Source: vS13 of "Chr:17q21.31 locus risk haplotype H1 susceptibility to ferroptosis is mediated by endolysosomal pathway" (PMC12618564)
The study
The authors differentiate human iPSC-derived neural progenitors into neurons by inducible NGN2 expression. The healthy donors carry either of two versions (haplotypes H1 and H2) of the chr:17q21.31 (MAPT) region. Antioxidants are left out of the medium for weeks to give mild chronic oxidative stress, and the haplotypes are compared.

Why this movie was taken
It is one of a set of day-long live/dead recordings of H1 and H2 lines. It shows line zihe (H2) after 5 weeks without antioxidants, on day 12 of neuronal differentiation. Living neurons carry a two-colour LIVE/DEAD kit: green (calcein) marks live cells, filling cell bodies and axons; red marks nuclei of dead cells (normally ethidium homodimer in this kit; the paper does not name the dye). Single panel, spinning-disk confocal, part of a tiled field. The printed clock runs from 0 to 22 h 42 min over 21 frames, about 68 min apart if evenly spaced. Scale bar 100 µm.

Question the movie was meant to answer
Do cell bodies and axons in this stressed H2 culture change over about a day, and if so, when and where in the field?

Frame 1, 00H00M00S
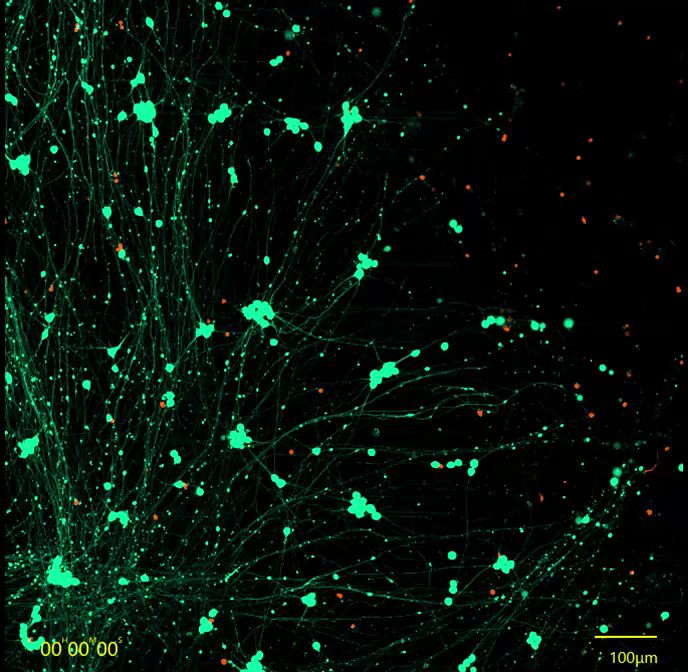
These human NGN2-induced neurons carry the H2 version of the MAPT region, which encodes tau, a protein that binds axonal microtubules. An axon depends on that microtubule track for transport from the soma, and on ATP to maintain its membrane and ion gradients. Weeks without antioxidants should strain mitochondria and calcium control, and long thin axons are probably vulnerable; the recording asks whether somata and axons hold up over a day. Calcein needs esterase activity and an intact membrane to stay inside a cell, while the dead-cell dye reaches nuclei only once the membrane has failed.

At the start, most neurons in the populated part of the culture are alive: calcein fills somata, many gathered in small clusters, and long axons that run in loose bundles between them and converge on a dense hub. Stress or earlier damage is probably already present. Many axons are studded with calcein-filled beads, which could be normal varicosities, focal swellings from stalled transport, or fragments of broken axons; one frame cannot separate these. Dead nuclei lie scattered among the live neurons, some against living clusters, and beyond the outer axons they sit where few live processes remain. That margin may have degenerated before filming, or never been well innervated.

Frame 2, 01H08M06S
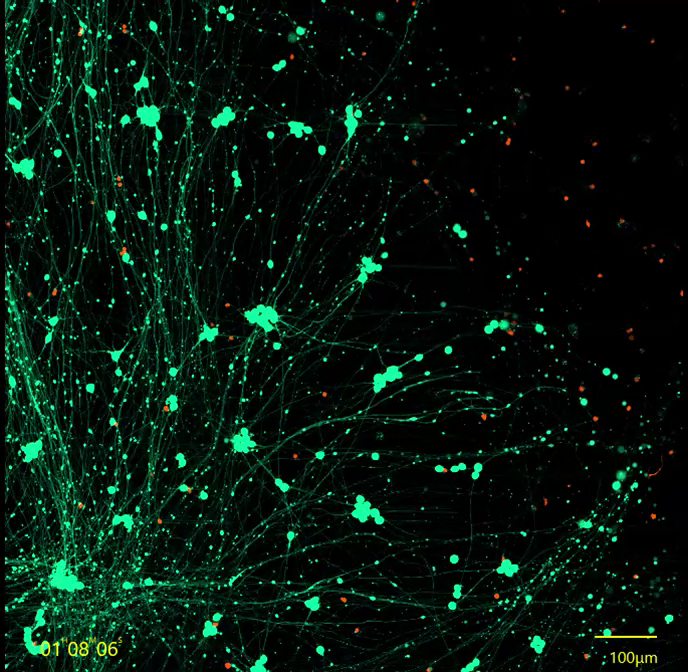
Within the first hour the somata hold while their axons become more visibly beaded. Nearly every cluster keeps its calcein and its place, and dead nuclei mostly stay where they were, so cell bodies are not failing in numbers. Along the bundles running into the dense hub, and on the outer axons, calcein beads look brighter and more numerous, though most shafts can still be followed between them. Probably cytoplasm is collecting in focal swellings where microtubule transport or ion and water balance is faltering; in other neurons such beading can precede fragmentation but can also reverse. Axons in the bundles also look somewhat brighter, so continued calcein loading could be making existing varicosities easier to see.

At the outer margin, one rounded, bright soma has faded to a ghost, with no dead-dye nucleus evident there. Its membrane may have leaked calcein before nuclear staining became visible, or a loosely attached cell may have lifted out of focus.

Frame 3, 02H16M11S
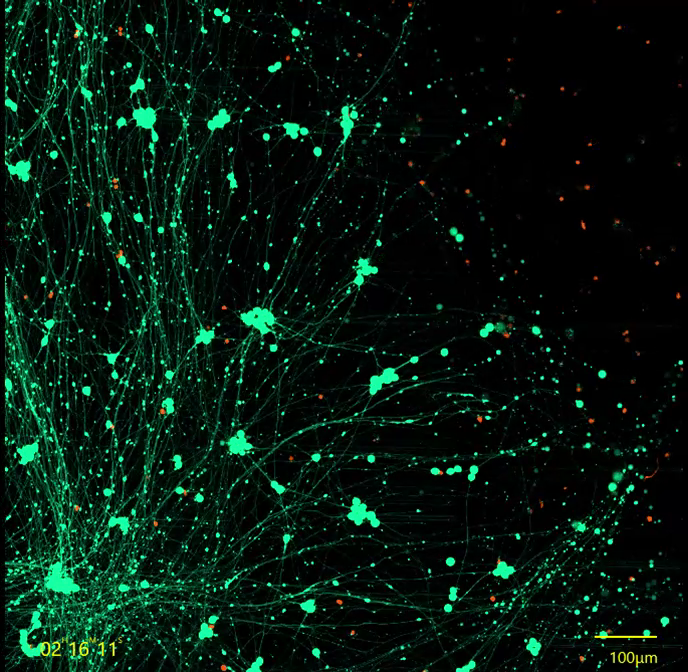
The neurons mostly hold, but axons at the outer margin now seem to swell into beads rather than merely fill with dye. Clusters keep their calcein and arrangement, and dead nuclei beside living somata are nearly all the same ones as before, so no wave of cell death is under way.

Around the hub, beads and the shafts between them gain signal together, each by about a fifth, which fits continued calcein loading and weakens my earlier reading that swelling was progressing there. At the margin the beads enlarge by about a quarter while their shafts become no brighter, and extra beads appear along the processes that reach furthest out. Cytoplasm is probably gathering in focal swellings there, in the segments furthest from somatic supply. The marginal axons can still be followed between beads, so they have not clearly broken, though slight defocus could hide thin links.

A few isolated cells fare worse. One soma of a touching marginal pair dims, and a bright soma just off the small cluster at the outer edge of the inner axon field loses its calcein. No dead nucleus marks that site yet, so leakage and detachment both remain possible.

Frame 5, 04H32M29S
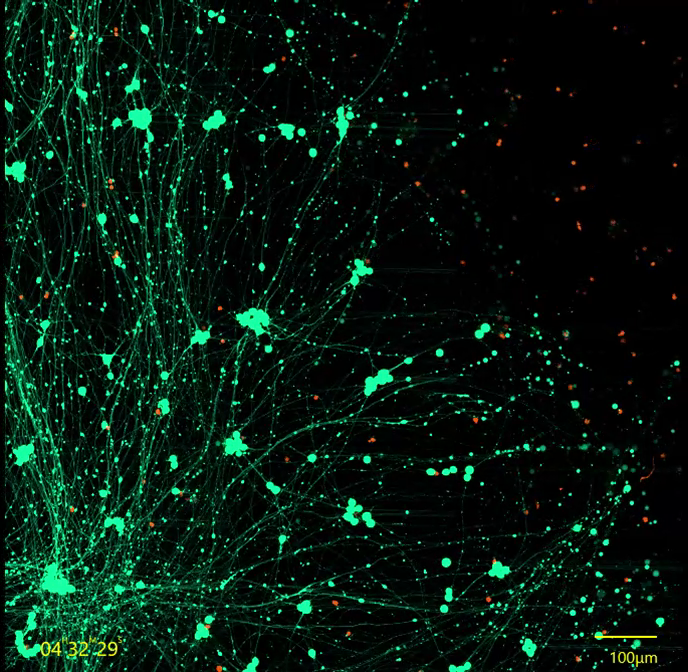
Individual neurons now die both at the margin and inside the axon field, and marginal axons begin to lose their shafts. At the margin several rounded, calcein-filled bodies disappear: of one pair, one is gone by the middle of the interval and its neighbour by the end. No dead nuclei appear there, so they may have leaked calcein or simply detached.

Elsewhere a dead nucleus follows calcein loss. One appears beside the small cluster at the outer edge of the inner field, where a soma lost its calcein in the previous interval. Another appears in the marginal ghost left during the first hour, more than three hours after its calcein went. Small molecules therefore seem to leave before enough dye has bound the nucleus to be seen. Among the inner bundles, one bright soma has also lost its calcein by the end. A second cluster, farther out, opens into two groups as a soma between them loses its calcein, so loss of that cell probably made the gap.

At the margin axon shafts dim by about a quarter while their beads stay swollen; around the hub shafts hold. Fading of the dye everywhere would not produce that difference. Cytoplasm is probably being drawn from shafts into beads as the cytoskeleton weakens, though local defocus could hide thin links.

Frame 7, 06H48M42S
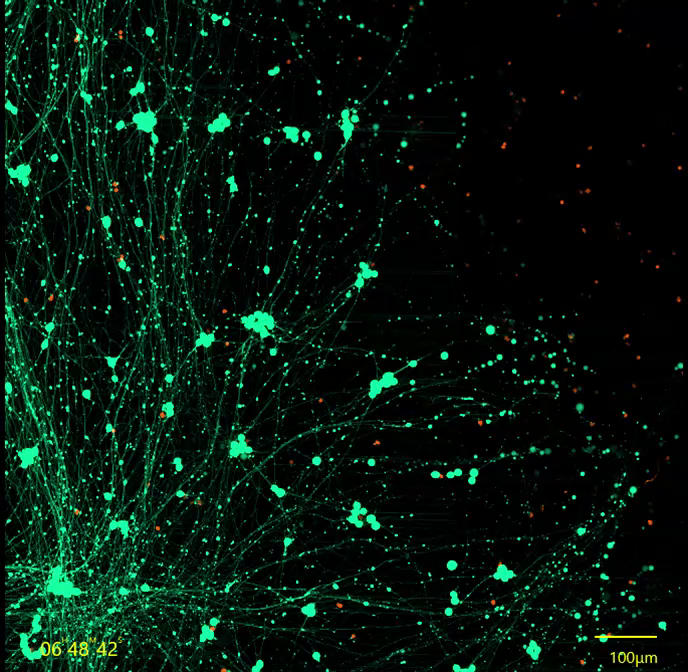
The axons outside the hub are losing continuity while most cell bodies remain intact. Among the outer clusters and at the margin, shafts fade by about another quarter, leaving rows of separate calcein beads; an arched axon beyond the outer clusters, still traceable at the start of this interval, is mostly beads by the end. Near the hub and in the inner bundles, shafts dim by well under a tenth. The long axon running outward from the uppermost outer cluster grows fainter and more beaded but can still be followed. Probably the cytoskeleton is failing between swellings, which would cut distal segments off from somatic supply. General calcein loss or slight defocus would also hide thin shafts before saturated beads, but would have to act mainly on the outer field.

Cell-body loss remains sporadic. At the margin, one of two touching somata dims, then disappears, while its neighbour survives; another rounded body farther out fades. Neither gains an evident dead nucleus, so leakage and detachment both remain possible. Among the inner bundles, the soma that had just lost its calcein gains a dead nucleus by 5 h 41 min, and a nucleus also stains in the gap of the opened outer cluster; membranes have failed at both sites. One cell of an inner cluster begins to dim beside bright companions.

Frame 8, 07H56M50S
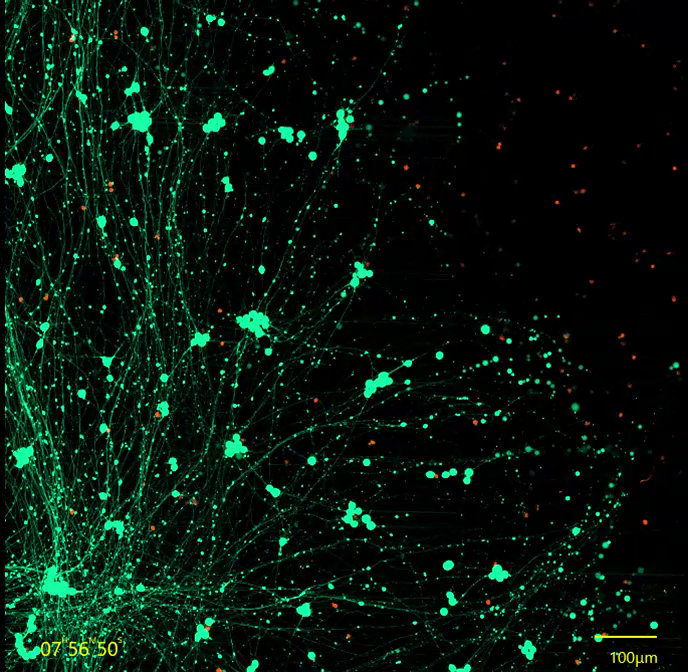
The culture mostly pauses here: somata survive, and axonal breakdown advances little beyond the previous interval. Every major cluster keeps most of its calcein, and the dead nuclei are essentially the same ones as before, with no clear new death. The whole field shifts together, so this is stage drift rather than neurons migrating.

Between the central clusters, axons stay heavily beaded, but many shafts can still be followed, including those linking the largest inner cluster to its outer neighbours. The process running outward from the uppermost outer cluster is also still faintly traceable. Some intact membrane, and probably enough cytoskeleton to hold the beads in line, must persist in these axons, so damage is patchy and slow rather than a synchronous collapse.

Loss continues slowly in single cells. At the far margin a rounded calcein-filled body among the outermost beads is no longer distinct; leakage, detachment or defocus could each explain it, since no dead nucleus clearly replaces it. The soma that had begun to dim within an inner cluster dims further in place while its companions stay bright, which fits a slow leak in one neuron better than detachment.

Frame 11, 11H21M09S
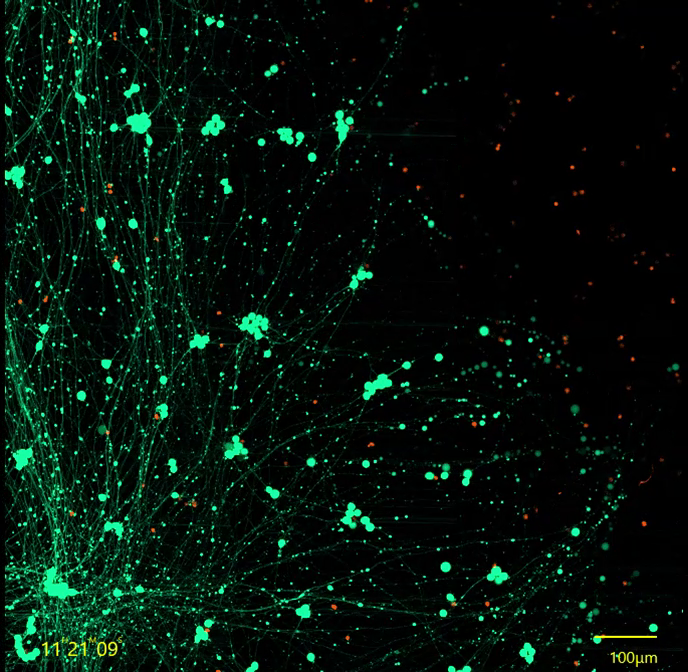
Calcein loss continues neuron by neuron, now at several sites inside the inner field, while the main bundles and hub survive. Between the inner clusters, one rounded body dims in place, becomes a ghost and is nearly gone about two hours later; such gradual fading favours membrane leakage over sudden detachment, though no dead nucleus appears there. Another soma nearer the hub has faded beside an already dead-stained nucleus, and further cells of a neighbouring cluster dim while their companions stay bright. In a touching pair farther out, one cell loses its calcein in the first hour and a dead nucleus is clear there by the next frame, so that loss was a death. Failure is therefore cell by cell, even among touching neurons.

The somata of the largest inner cluster and one upper cluster have become distinct rounded bodies around small gaps, probably through rounding and weakened contacts, or loss of a central cell. A nearby multipolar neuron has also lost visible neurites and rounded up.

Beads along the outer axons become sparser or fade, especially beyond the uppermost outer cluster, so distal remnants are probably leaking or detaching. The inner bundles remain beaded but traceable, which still argues against synchronous collapse. Their shafts and those at the hub dim by about a fifth, so general calcein loss or bleaching may now add to the fading.

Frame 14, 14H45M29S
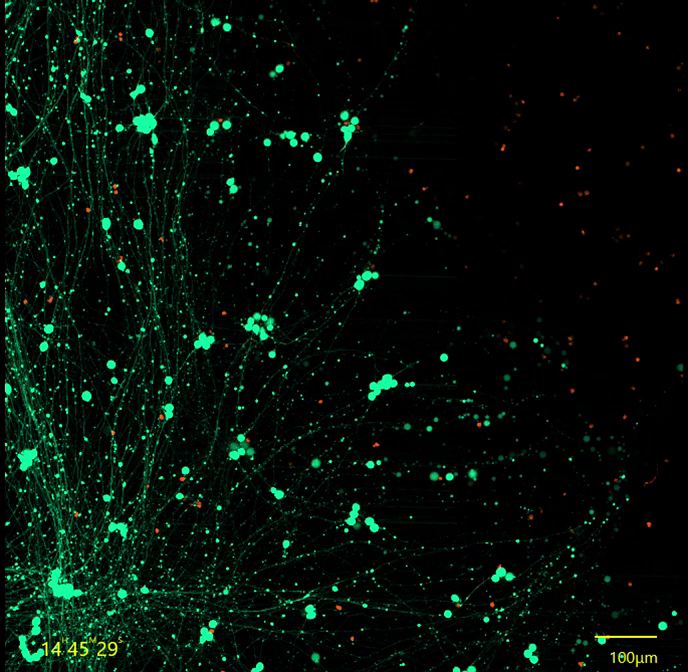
Neuronal death now reaches the clusters more widely, and more calcein losses are matched by dead-dye nuclei. In a small upper cluster the somata first separate; then one loses its calcein, and a stained nucleus appears beside the survivors. The uppermost outer cluster also thins as dead nuclei emerge among its cells. Among the inner bundles, one of two touching somata is bright at 12 h 29 min and replaced by a dead nucleus at 13 h 37 min, while its partner stays filled. Calcein loss and nuclear staining can thus fall within one hour, which makes membrane failure a better explanation than detachment at these sites. Touching neighbours keep their calcein, so failure still depends on each neuron's own state.

The largest inner cluster opens into a clearer ring as a central cell loses its calcein and others dim; only a trace of nuclear dye marks the centre so far. At the margin, one bright rounded body vanishes within the first hour and another late in the interval, while others fade and blur, perhaps by lifting off.

Distal axons are faring worst: the outer arc of beads thins out, and shafts beyond the outer clusters become hard to follow. Inner bundles are fainter but still traceable, so axon loss probably remains graded, with the far ends failing first.

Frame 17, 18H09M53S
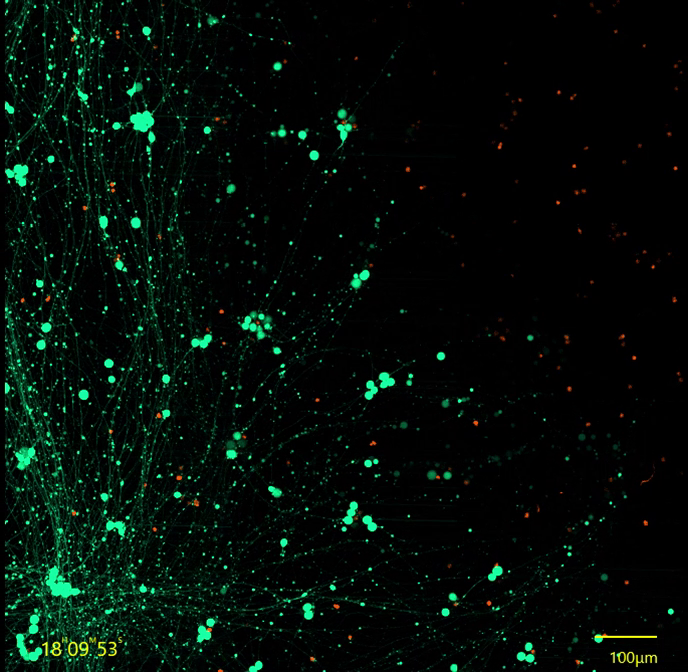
Cell death now spreads through the middle clusters, one neuron at a time, while the hub and the large cluster at the top of the inner bundles stay filled with calcein. The small upper cluster that had begun dying loses one soma in the first hour and its larger survivor in the next, leaving dead nuclei beside one small calcein-filled body. In a cluster beside the inner bundles, one cell dims before disappearing as its neighbours persist, which favours gradual membrane leakage over detachment. The partner of the inner soma that died about three hours earlier now also loses its calcein between two frames, and a faint dead nucleus then brightens there, so touching neurons can fail separately.

A dead nucleus is now evident inside the ring of the largest inner cluster, strengthening the idea that it opened around a dying central cell. The next cluster outward separates into rounded somata, probably as contacts weaken.

The axons linking these clusters fade to sparse beads, and more marginal bodies vanish. Inner bundles remain traceable though fainter. Damage is thus probably advancing inward, although some outer neurons still survive, so local support and individual vulnerability may both matter.

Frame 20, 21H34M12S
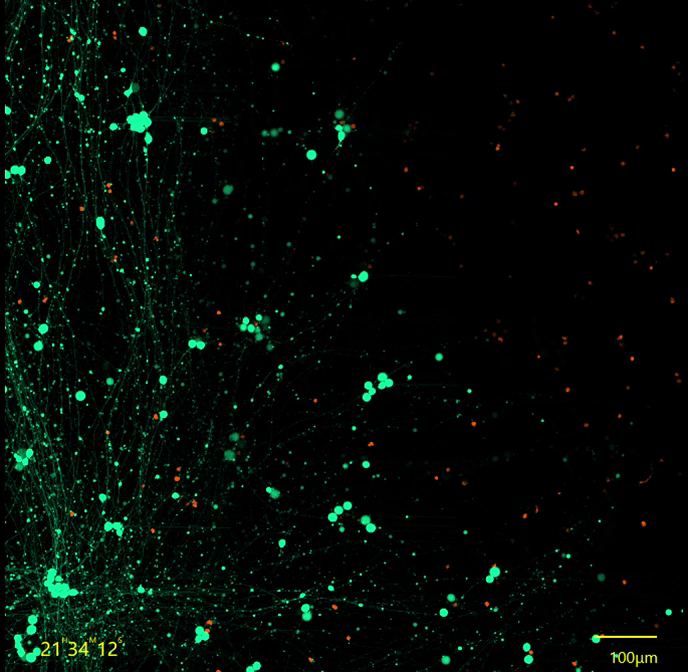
Neurons embedded among the inner bundles now die one by one, and two of them show how variably nuclear staining follows calcein loss. Of two bright somata lying side by side in the upper bundles, one loses its calcein within the first hour, and about two hours later a dead-dye nucleus is plain where it had been. In a group below the hub's outgoing axons, a soma loses its calcein in the second hour and its nucleus is already stained by the same frame. The membrane probably leaks before enough dye builds up in the nucleus to be seen, by a delay that differs between cells, so some losses without a stained nucleus may have been deaths rather than detachments.

The pattern repeats across the inner field. A tight cluster near its far edge loses cells stepwise, a three-cell group loses one after it dims, and cells of the largest inner cluster fade beside their dead neighbours. The large upper cluster and hub remain filled with calcein.

Outer axons are reduced to sparse, fading beads, while inner shafts remain traceable but fainter. Some outer clusters still survive, so position alone does not determine which neurons fail. In one, a row of three somata slides by up to about one and a half cell diameters in the last hour while neighbours stay put, so its anchorage is weakening.

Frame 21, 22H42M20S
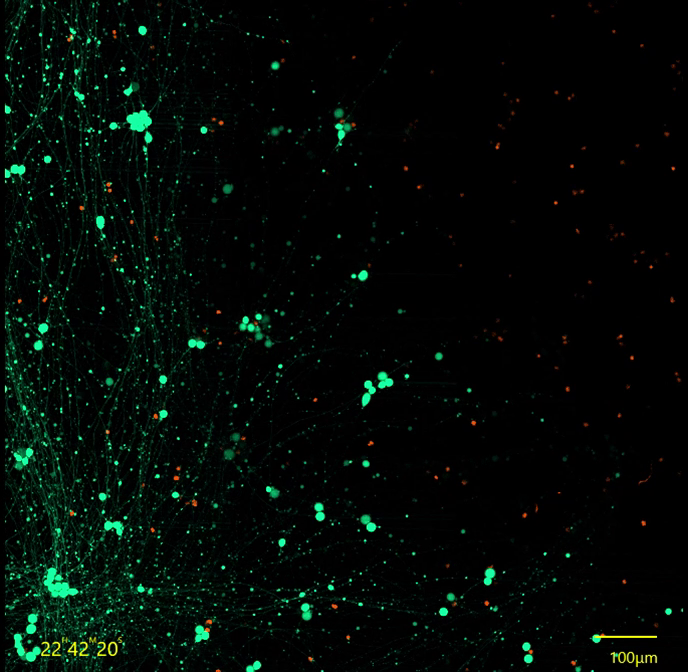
Loss of adhesion now clearly accompanies membrane failure. The three-neuron row that had begun to slide in the outer part of the inner field becomes a pair about two cell diameters farther away, probably two of its cells after the third was lost. An outer pair also shifts and turns while its surroundings stay put, so these somata are probably weakly anchored, perhaps because their neurites have degenerated. Two bright, isolated somata, one near the inner bundles and one farther out, vanish without an evident dead nucleus. Detachment is plausible for both, though rapid leakage before nuclear staining is not excluded; not every loss should be counted as a proven death.

Slow failure also continues: two ghost-like somata beside dead nuclei dim further. The hub, large upper cluster and inner bundles persist. Over the day, these H2 neurons thus lose distal axons early and somata one by one, increasingly in the inner field later. This movie alone cannot attribute that to haplotype, oxidative stress or imaging.

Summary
A living neuron keeps calcein inside an intact membrane, and its axon depends on microtubule transport, mainly from the soma. The dead-cell dye enters nuclei only after the membrane fails. At 0 h most of these H2 neurons are alive, in clusters joined by long, already beaded axons, with dead nuclei scattered mainly at the outer margin. Over the first two hours beads and shafts brighten together near the hub, which fits calcein loading. At the margin beads keep enlarging while shafts stop brightening, then dim by about a quarter by 4.5 h, which suggests real focal swelling. By 7 to 8 h many outer axons are rows of beads, while shafts near the hub have changed little and most somata persist. Single neurons die from the start, one among the inner bundles by 4.5 h, but loss of filled somata quickens after about 11 h, as clusters round up and open around dead nuclei. By 18 h outer axons are sparse beads, and in the last two hours some somata slide or come loose. At 22 h 42 min about half the calcein-filled somata remain; the hub, the large upper cluster and thinned inner bundles survive. Cytoskeletal and transport failure probably precedes membrane failure, but neither was labelled.

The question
Yes. Both axons and cell bodies deteriorate, and the movie shows clearly when and where. Marginal axons swell into larger beads by 2 h 16 min to 4 h 32 min and lose continuity by about 7 to 8 h, when most clusters are still intact. Somata are lost sporadically in the first hours, mostly at the margin but also inside the axon field, then about two and a half times as often in the second half as in the first, including many inner neurons. Survival is best at the hub and inner bundles. The cause is answered only in part. In companion recordings on nearly the same clock, another H2 line at day 12 also loses about half its calcein-filled somata, and an H1 line at day 9 loses nearly all of them while its dead nuclei about double, so decline is not peculiar to H2. Those lines differ in age, density and starting health, and the antioxidant-fed recordings examined carry no dead-cell signal, so haplotype, stress, dye toxicity and light damage cannot be separated. Fading calcein or defocus could exaggerate the loss of thin shafts.

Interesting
1. At the margin, beads swell as their shafts fade, stay filled with calcein for hours after the shafts disappear, then fade. They may be resealed axon fragments that outlive their connection. In fly neurons oxidative stress produces axonal swellings with disorganised microtubules [PMC12539546], so tau-bound tracks are a reasonable suspect. I am moderately sure, since thin links could be below detection. Membrane and tubulin markers, with photobleaching of single beads, would test continuity.

2. In about a dozen neurons a dead nucleus appears where calcein was lost. The delay varies from none resolvable within an hour to over three hours, and most of the roughly fifty soma losses gain no clear nucleus. The membrane may leak small molecules first, at a rate that differs between cells, or many cells may detach. I am confident that delays vary, less so of why. Faster z-stacks with a nuclear label and an annexin V or caspase reporter would separate these.

3. Neurons in the hub and large upper cluster outlast most others, yet touching neighbours elsewhere die separately, in one inner pair more than three hours apart. Dense contacts may protect, or position may reflect healthier cells or firmer attachment. I am confident of the pattern, not the cause. Varying plating density and adhesion, while imaging mitochondrial potential and calcium, would test this.

